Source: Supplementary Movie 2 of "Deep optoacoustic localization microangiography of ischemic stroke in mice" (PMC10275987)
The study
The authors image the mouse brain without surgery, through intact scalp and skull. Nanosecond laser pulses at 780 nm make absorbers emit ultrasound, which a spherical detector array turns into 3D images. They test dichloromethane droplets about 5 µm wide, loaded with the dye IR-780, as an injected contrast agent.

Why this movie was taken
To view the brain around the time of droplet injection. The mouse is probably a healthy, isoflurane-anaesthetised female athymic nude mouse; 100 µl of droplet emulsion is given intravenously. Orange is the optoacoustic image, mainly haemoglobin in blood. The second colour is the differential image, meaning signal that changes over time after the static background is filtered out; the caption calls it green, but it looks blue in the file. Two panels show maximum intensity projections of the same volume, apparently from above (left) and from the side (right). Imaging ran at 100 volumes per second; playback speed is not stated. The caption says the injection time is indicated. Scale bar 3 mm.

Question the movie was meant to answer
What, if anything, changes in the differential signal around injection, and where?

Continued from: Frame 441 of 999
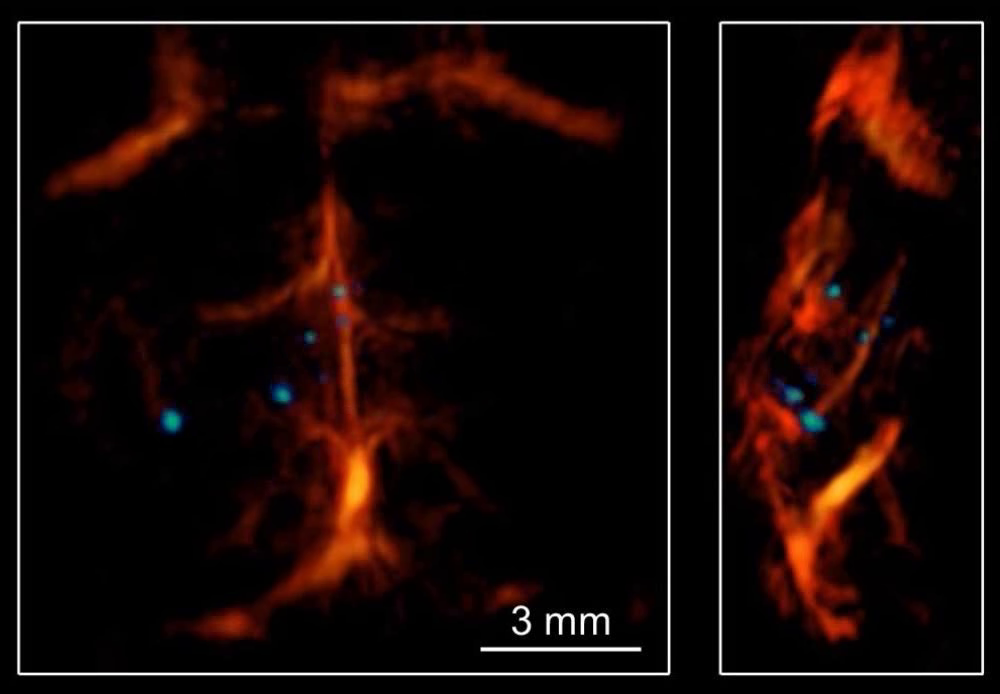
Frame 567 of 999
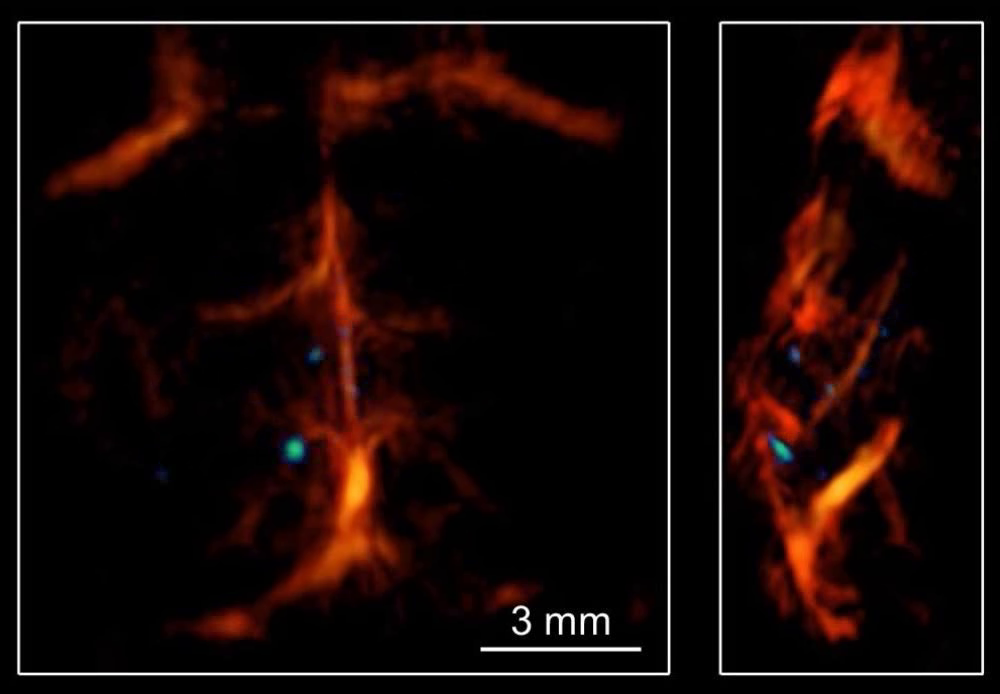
Droplets keep crossing the brain in irregular bursts, and the midline supply is now seen rising from depth. The lateral droplet of 441 runs on about 0.8 mm and is last seen near 445, and the head is nearly clear at 449–455 and 469–473. From 499 to 507 one droplet climbs about 1.2 mm almost vertically in the midline, near 15 mm/s at one volume per frame, then enters the hemisphere opposite the faint lateral vessels at 509. An artery feeding the surface from below fits this; a vein draining the surface would carry it the other way.

From 549 to 563 a droplet leaves the midline near the presumed confluence, runs about 1 mm outward, then sinks about 0.8 mm at nearly the same spot, again like a penetrating arteriole. By 567 another follows the same route and lies about 1.2 mm from the midline, where haemoglobin shows no clear vessel.

One passage differs: at 511–517 a droplet in the front cortex runs about 1.5 mm toward the midline without slowing. It could be in a cortical vein or a curving arterial branch.

About 5.5 s after the symbol, if each frame is one volume, first-pass and recirculating droplets are probably mixed.

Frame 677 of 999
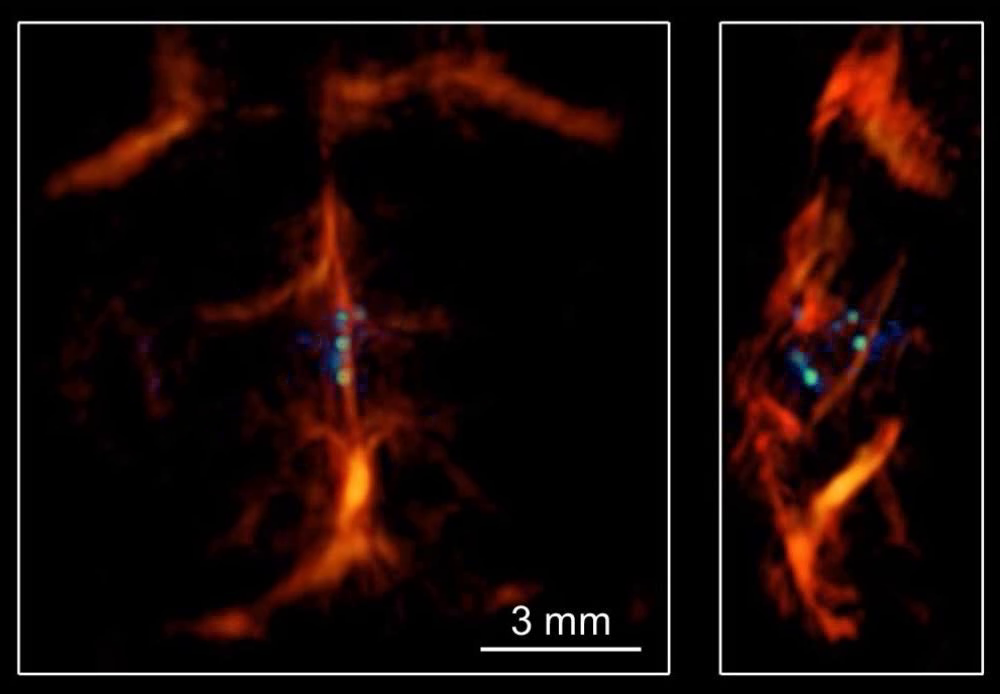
Arterial passages continue in bursts, ending with a close group in the midline vessels. The strong droplet of 567 runs on outward, stops about 1.7 mm from the midline and sinks by 575. At 587–597 another leaves the front midline, travels about 1.2 mm and slows, while one at 593–603 does the same in the other hemisphere. After a quiet spell at 603–615, a droplet at 629–637 repeats the lateral route toward the midline.

From about 663 the head fills again, with up to nine foci at 673. By 677 several lie within roughly 1 mm of the midline. They occupy levels about 1 mm apart in the side view, one of them on the thin oblique vessel and others off it, so several midline vessels overlap from above. A bunched arrival is probable, but a cluster breaking up or chance overlap would look similar. Faint signal along the lateral vessel may be weaker droplets there.

Head movement is a less likely cause, because the brightest haemoglobin segment shows no differential signal. At about 6.6 s after the symbol, if each frame is one volume, recirculation probably contributes.

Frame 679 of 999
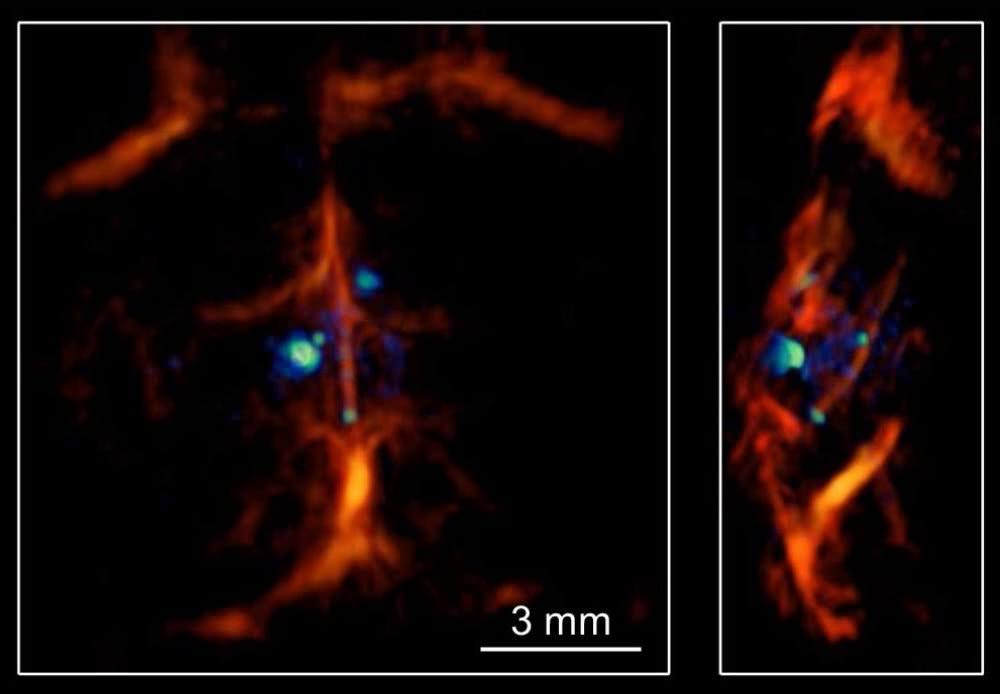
The midline group has dispersed within two volumes, so these droplets are riding fast blood. An exceptionally strong, broad source now lies about 0.9 mm beside the midline, close to where strong droplets passed at 233 and 301. It is probably a droplet or cluster that has left the midline for the same surface artery, as the earlier one did at 231–233. Its width may reflect strong signal near the surface as well as size, since faint haze also spreads around the midline.

The small focus beside it is about 1.3 mm deeper, so the two are in different vessels. It has shifted about 0.4 mm outward at nearly constant depth, near 20 mm/s at one volume per frame. In the other hemisphere a focus has moved about 0.65 mm forward and outward.

A midline focus now lies on the thin oblique vessel near its back end, roughly 0.7 mm behind one seen at 677. Because two droplets compete for that starting point, this link is uncertain. Its speed, near 35 mm/s, would suit an artery better than a mouse vein, so it need not mean sinus drainage. The faint signal along the lateral vessel has mostly gone.

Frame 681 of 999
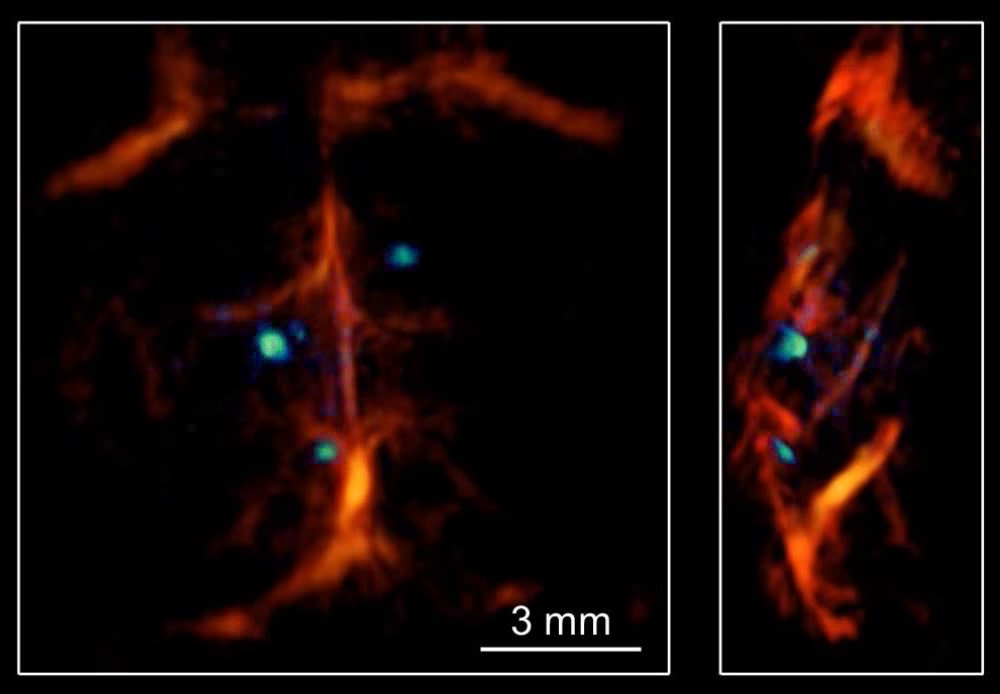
Flow is carrying the same droplets outward through branches in both hemispheres. The strong source moves about 0.6 mm and the opposite focus about 0.7 mm, both away from the midline and from the presumed confluence at nearly constant depth. The small companion moves about 0.4 mm outward, still much deeper than the strong source. Three foci keeping their relative brightness makes chance replacement unlikely, and outward travel opposes drainage into the sinus, so these are most likely branches of the anterior cerebral artery.

The midline focus is replaced by one beside it, nearer the confluence, further out and about 0.6 mm more superficial. Earlier droplets took the same turn, leaving the back of the thin oblique vessel, rising and heading outward. A single droplet following that arterial branch is therefore the simplest explanation.

If each frame is one volume, the strong source moves near 30 mm/s, within the range measured in mouse pial arterioles (up to 49 mm/s, PMC9191662). It has lost its wide halo within one step, so the breadth was probably an imaging effect rather than droplet size.

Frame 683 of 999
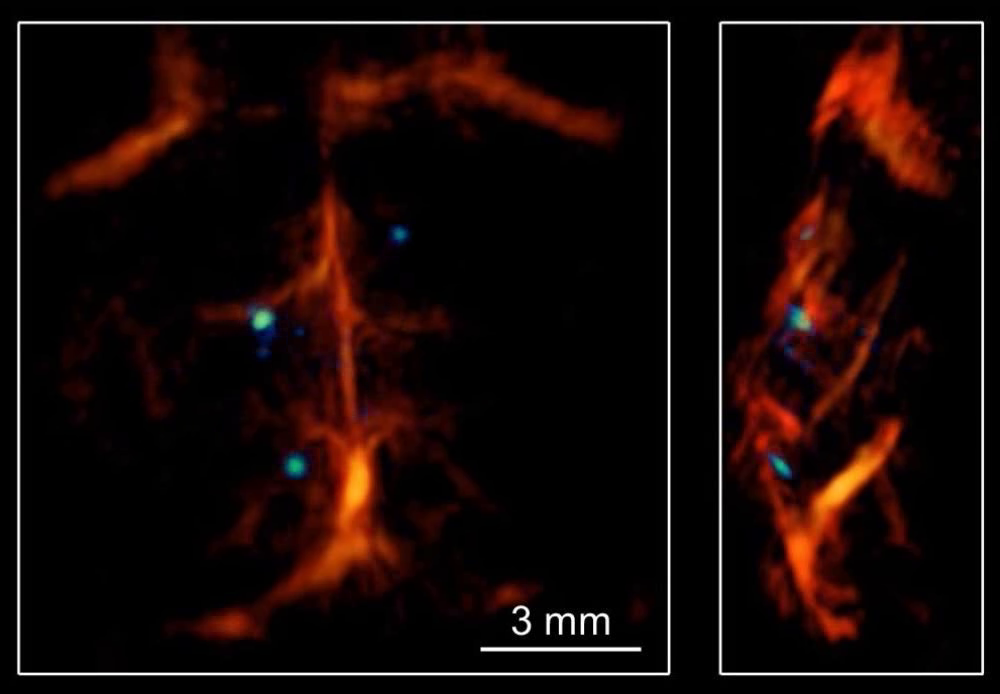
Flow keeps carrying the droplets along separate arterial branches, whose paths now curve and diverge. The strong source advances about 0.5 mm, mostly away from the presumed confluence and only slightly outward, with little depth change. The opposite focus travels about 0.4 mm in a similar direction, drifting slightly toward the midline as it dims, which suggests a curving branch.

The focus near the confluence moves about 0.65 mm outward and farther back at almost constant depth. With the previous step, it has now travelled away from the midline twice in succession, which favours arterial branches spreading from the midline over drainage into a sinus.

The small companion stays put and fades, so it may be slowing as it enters a smaller vessel, or be a filter residue. Weak signal near the strong source's former position could likewise be residue or a following droplet. The faint signals along the midline and lateral vessel have mostly gone, showing no sustained filling there.

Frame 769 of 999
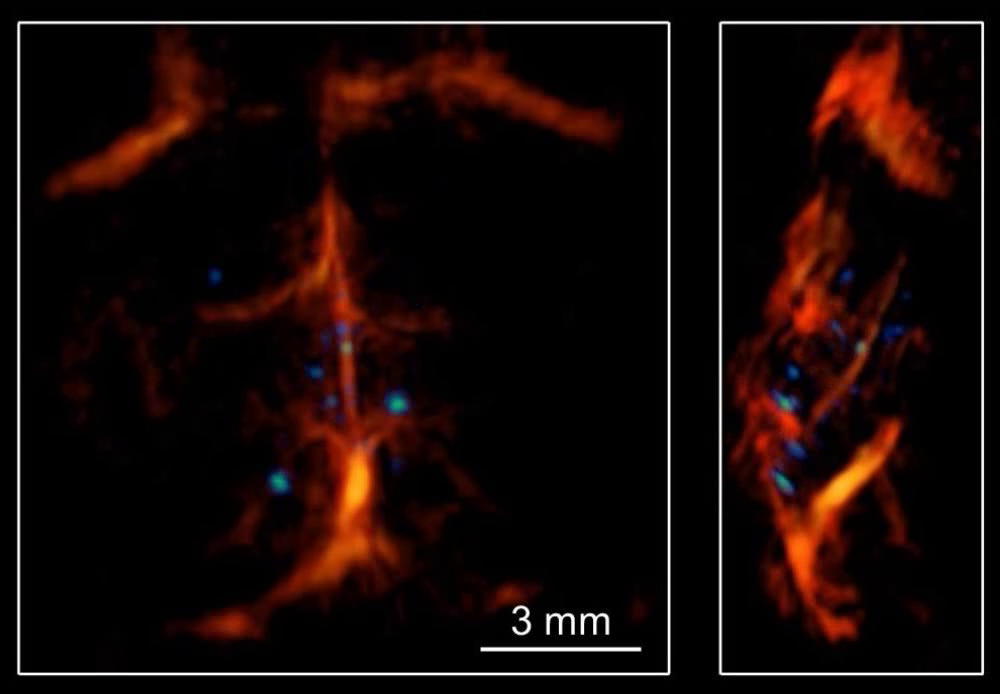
Arteries keep delivering droplets in bursts, and one passage now looks venous. After 683 the strong droplet slows and then sinks by 693, and the one behind the confluence level also stops and sinks by 691, both like penetrating arterioles. Then, from 689 to 693, a droplet in the other hemisphere runs about 1.4 mm toward the midline along the visible side branch, without slowing. A cortical vein draining toward the sagittal sinus would carry it that way, although the three points could belong to different droplets.

Lateral droplets again head inward at 711–719, and one at 717–729 retraces the strong droplet's curved path of 679–687, so these are fixed flow channels that haemoglobin shows poorly. The head is almost empty at 737–743. From 745 to 755 a droplet climbs about 1.3 mm in the midline, then enters the hemisphere opposite the faint lateral vessels by 761.

By 769 about eight foci span roughly 2 mm of depth, among the fullest sets so far. A late, denser part of the bolus or recirculating droplets could produce this. One lies about 0.4 mm beyond the 683 focus near the confluence, on the same outward branch. On the midline the foci lie at different depths, again showing stacked vessels.

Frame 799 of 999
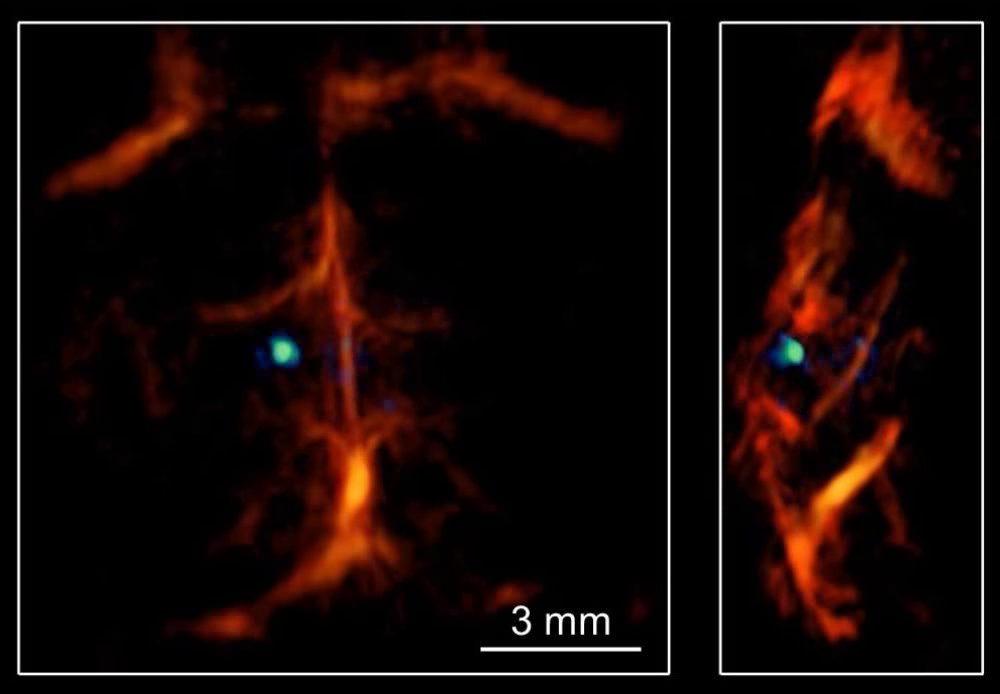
Short arterial bursts continue, and the full set at 769 was brief. One droplet at 771–777 runs outward along the familiar route from the midline, and by 779 the head is almost clear. This argues against steady accumulation, although lodged droplets would be filtered out.

Two separate droplets then enter the front of the hemisphere opposite the faint lateral vessels. The first moves about 0.9 mm outward from 785 to 787, near 45 mm/s at one volume per frame, then stops; from 789 to 795 it stays within about 0.2 mm while sinking about 0.6 mm, like a droplet diving into a penetrating arteriole. The second appears at 789 and moves about 0.6 mm outward by 791 along a neighbouring branch.

Between 795 and 799 a droplet leaves the midline, rises and runs outward in the other hemisphere, brightening as it reaches the surface. It lies where a weak focus was seen at 789, so different droplets reuse this channel, which haemoglobin does not show. A midline focus at 793 again lies on the thin oblique vessel.

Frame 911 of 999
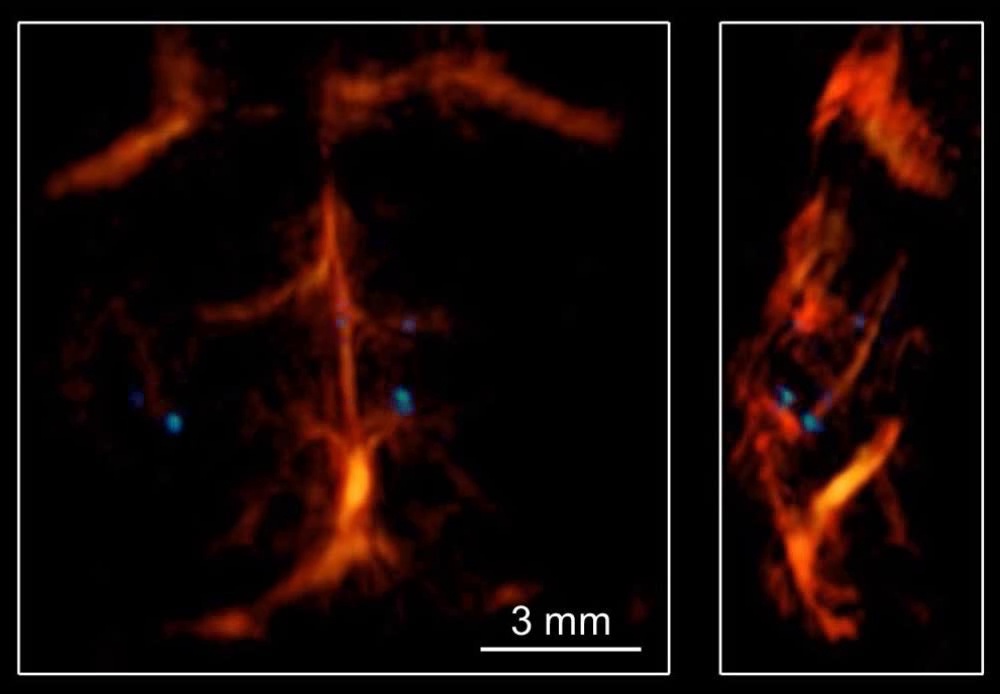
Droplets keep arriving by both arterial routes, with a few passages that look venous. The strong droplet of 799 stops about 1.6 mm from the midline and sinks about 0.6 mm by 809, so it probably entered a penetrating arteriole. Droplets at 805–817 and 825–837 leave the back of the midline and run outward behind it. Lateral droplets at 807–815 move toward the midline, slow and then stay near 2.8 mm from it, again suggesting a watershed between the two supplies.

The head is clear at 851–855. From 857 to 863 a droplet in the hemisphere opposite the faint lateral vessels runs about 2 mm toward the midline along the visible side branch, its later steps longer than its first. Converging veins would produce that, so this may be droplet-carrying blood returning to the sagittal sinus.

A droplet at 889–895 moves outward a little and sinks about 0.6 mm, close to where the droplet of 799 passed. By 911 two clear foci and several fainter ones lie across both hemispheres, one of them on the lateral route about 3.4 mm from the midline, just beyond the visible end of the faint lateral vessel. About 8.9 s after the symbol, at one volume per frame, recirculation probably contributes.

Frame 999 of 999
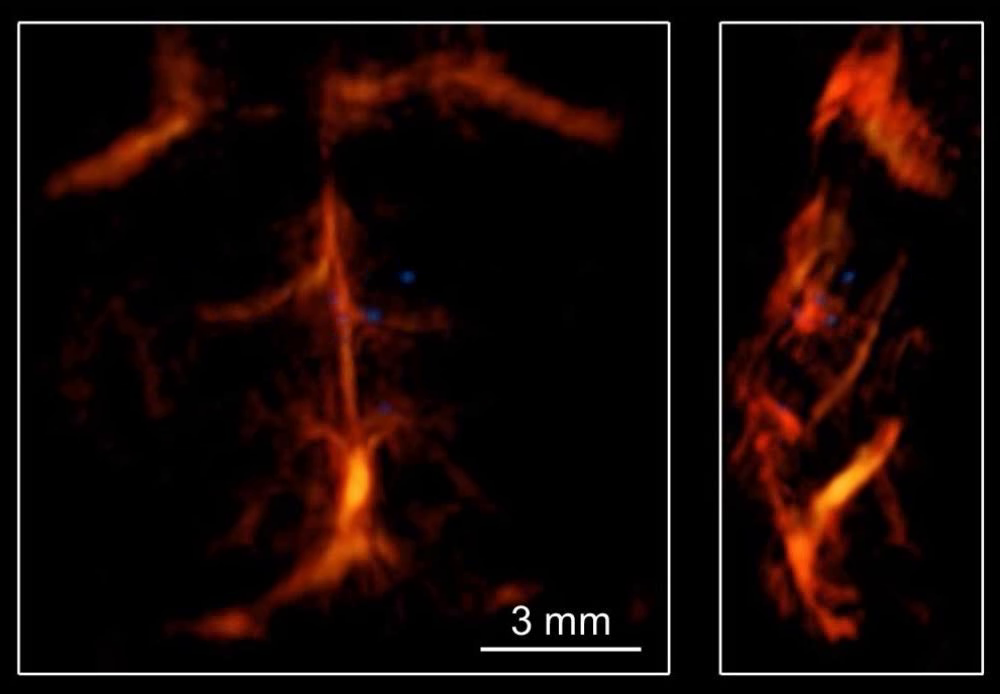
Blood still carries droplets through the brain in sparse, brief passages, with no sustained filling by the movie's end, about 9.8 s after the symbol at one volume per frame. From 911 to 917 a droplet follows the visible side branch toward the midline at a steady 15–20 mm/s, probably in a vein, while another runs outward at the back of the same hemisphere. Only faint or isolated signal remains at 923–927.

The midline-to-lateral artery is then used again and again: separate droplets run outward along it at 953–957, 965–969 and 971–979. The foci at 955 and 969 are therefore two quick droplets, not one slow one. A last droplet leaves the front midline at 993, enters the other hemisphere and sinks from 995 to 999, where a second moderate focus and some weaker ones remain.

At 969, two midline foci differ by about 0.6 mm in depth, supporting stacked midline vessels. The brightest haemoglobin segment shows no distinct focus at its own depth, although blood leaving the cortex should partly drain through sinuses. Fast flow, strong blood absorption or droplets held in capillaries may explain this. Recirculation is likely, but these frames cannot separate it from late first passage.

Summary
The heart pumps blood through the lungs and then into arteries, capillaries and veins of the head. Haemoglobin outlines the larger vessels: a superficial front midline vessel (probably the superior sagittal sinus), a thin oblique deep midline vessel, and a strongly absorbing segment that is probably the straight sinus. This map never changes and is most likely a fixed reference image. Injected droplets make flow visible because each is a sparse, strong absorber.

Times assume one volume per frame, which the file does not state. The differential signal stayed silent before and during the injection symbol (about frames 20–120, 1 s), which is drawn in five equal stages. Faint flashes began at 129; the first clear focus came at 199, about 1.8 s after the symbol began, plausible for passage through heart and lungs. Foci then came and went in bursts, fuller near 389–441, 563–569, 673–681 and 769, nearly absent at 255–261, 287–297, 603–615, 737–743 and 851–855.

Most trackable droplets behave like blood in arteries. From the midline, some rise from depth, run outward over the cortex in either hemisphere, and slow. Several then sink about 0.6–0.8 mm at one spot, as in penetrating arterioles. On the lateral side of one hemisphere, droplets run toward the midline instead, as middle cerebral artery branches would. The same routes are reused. A few late droplets (689–693, 857–863, 911–917) run toward the midline along a visible side branch and may be in a vein.

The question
After injection, the differential signal changes from no foci to brief, compact, moving ones, probably single droplets or clusters passing through vessels. They appear in the midline and both hemispheres, over about 2 mm of depth, mostly where haemoglobin shows no clear vessel; none was found in the broad front vessels, the brightest segment or the presumed transverse sinus. The movie answers whether and where signal changes clearly: compare frames 1, 21 and 119 with 203–213, 231–245 and 679–683. It answers the cause only partly. Order, delay, matching foci in both views and repeated vessel-like paths support droplets, but no sham injection is shown. Injection time is approximate, vessel identities are inferred, and lodged droplets would be filtered out.

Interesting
First, flow direction sorts the vessels. In medial cortex 99 of 110 tracked steps point outward, while in the far lateral cortex of one hemisphere all 29 point inward; shuffling the frame order removes the medial bias. The two sets meet 2–3 mm from the midline, near where anterior and middle cerebral territories meet at a watershed in mice (PMC10621965). Confidence is high for direction, moderate for arteries. Registering tracks to an angiogram with arteries and veins identified would test this.

Second, droplets arrive unevenly. Counts of new tracks are only slightly more clumped than random arrival would give, so chance explains much of it; uneven release from the lungs, clustering, breathing or recirculation could add the rest. Confidence is low for any cause. Counting droplets in every raw volume with simultaneous carotid detection and recorded breathing would separate these.

Third, droplets are seen entering the cortex far more often than leaving it. They may slow below the filter's limit, lodge in capillaries close to their own size, or be masked by strong blood absorption in sinuses. Confidence is moderate for the imbalance, low for a cause. Tests include simulated droplets added to raw data, unfiltered late imaging, and histology for lodged droplets.

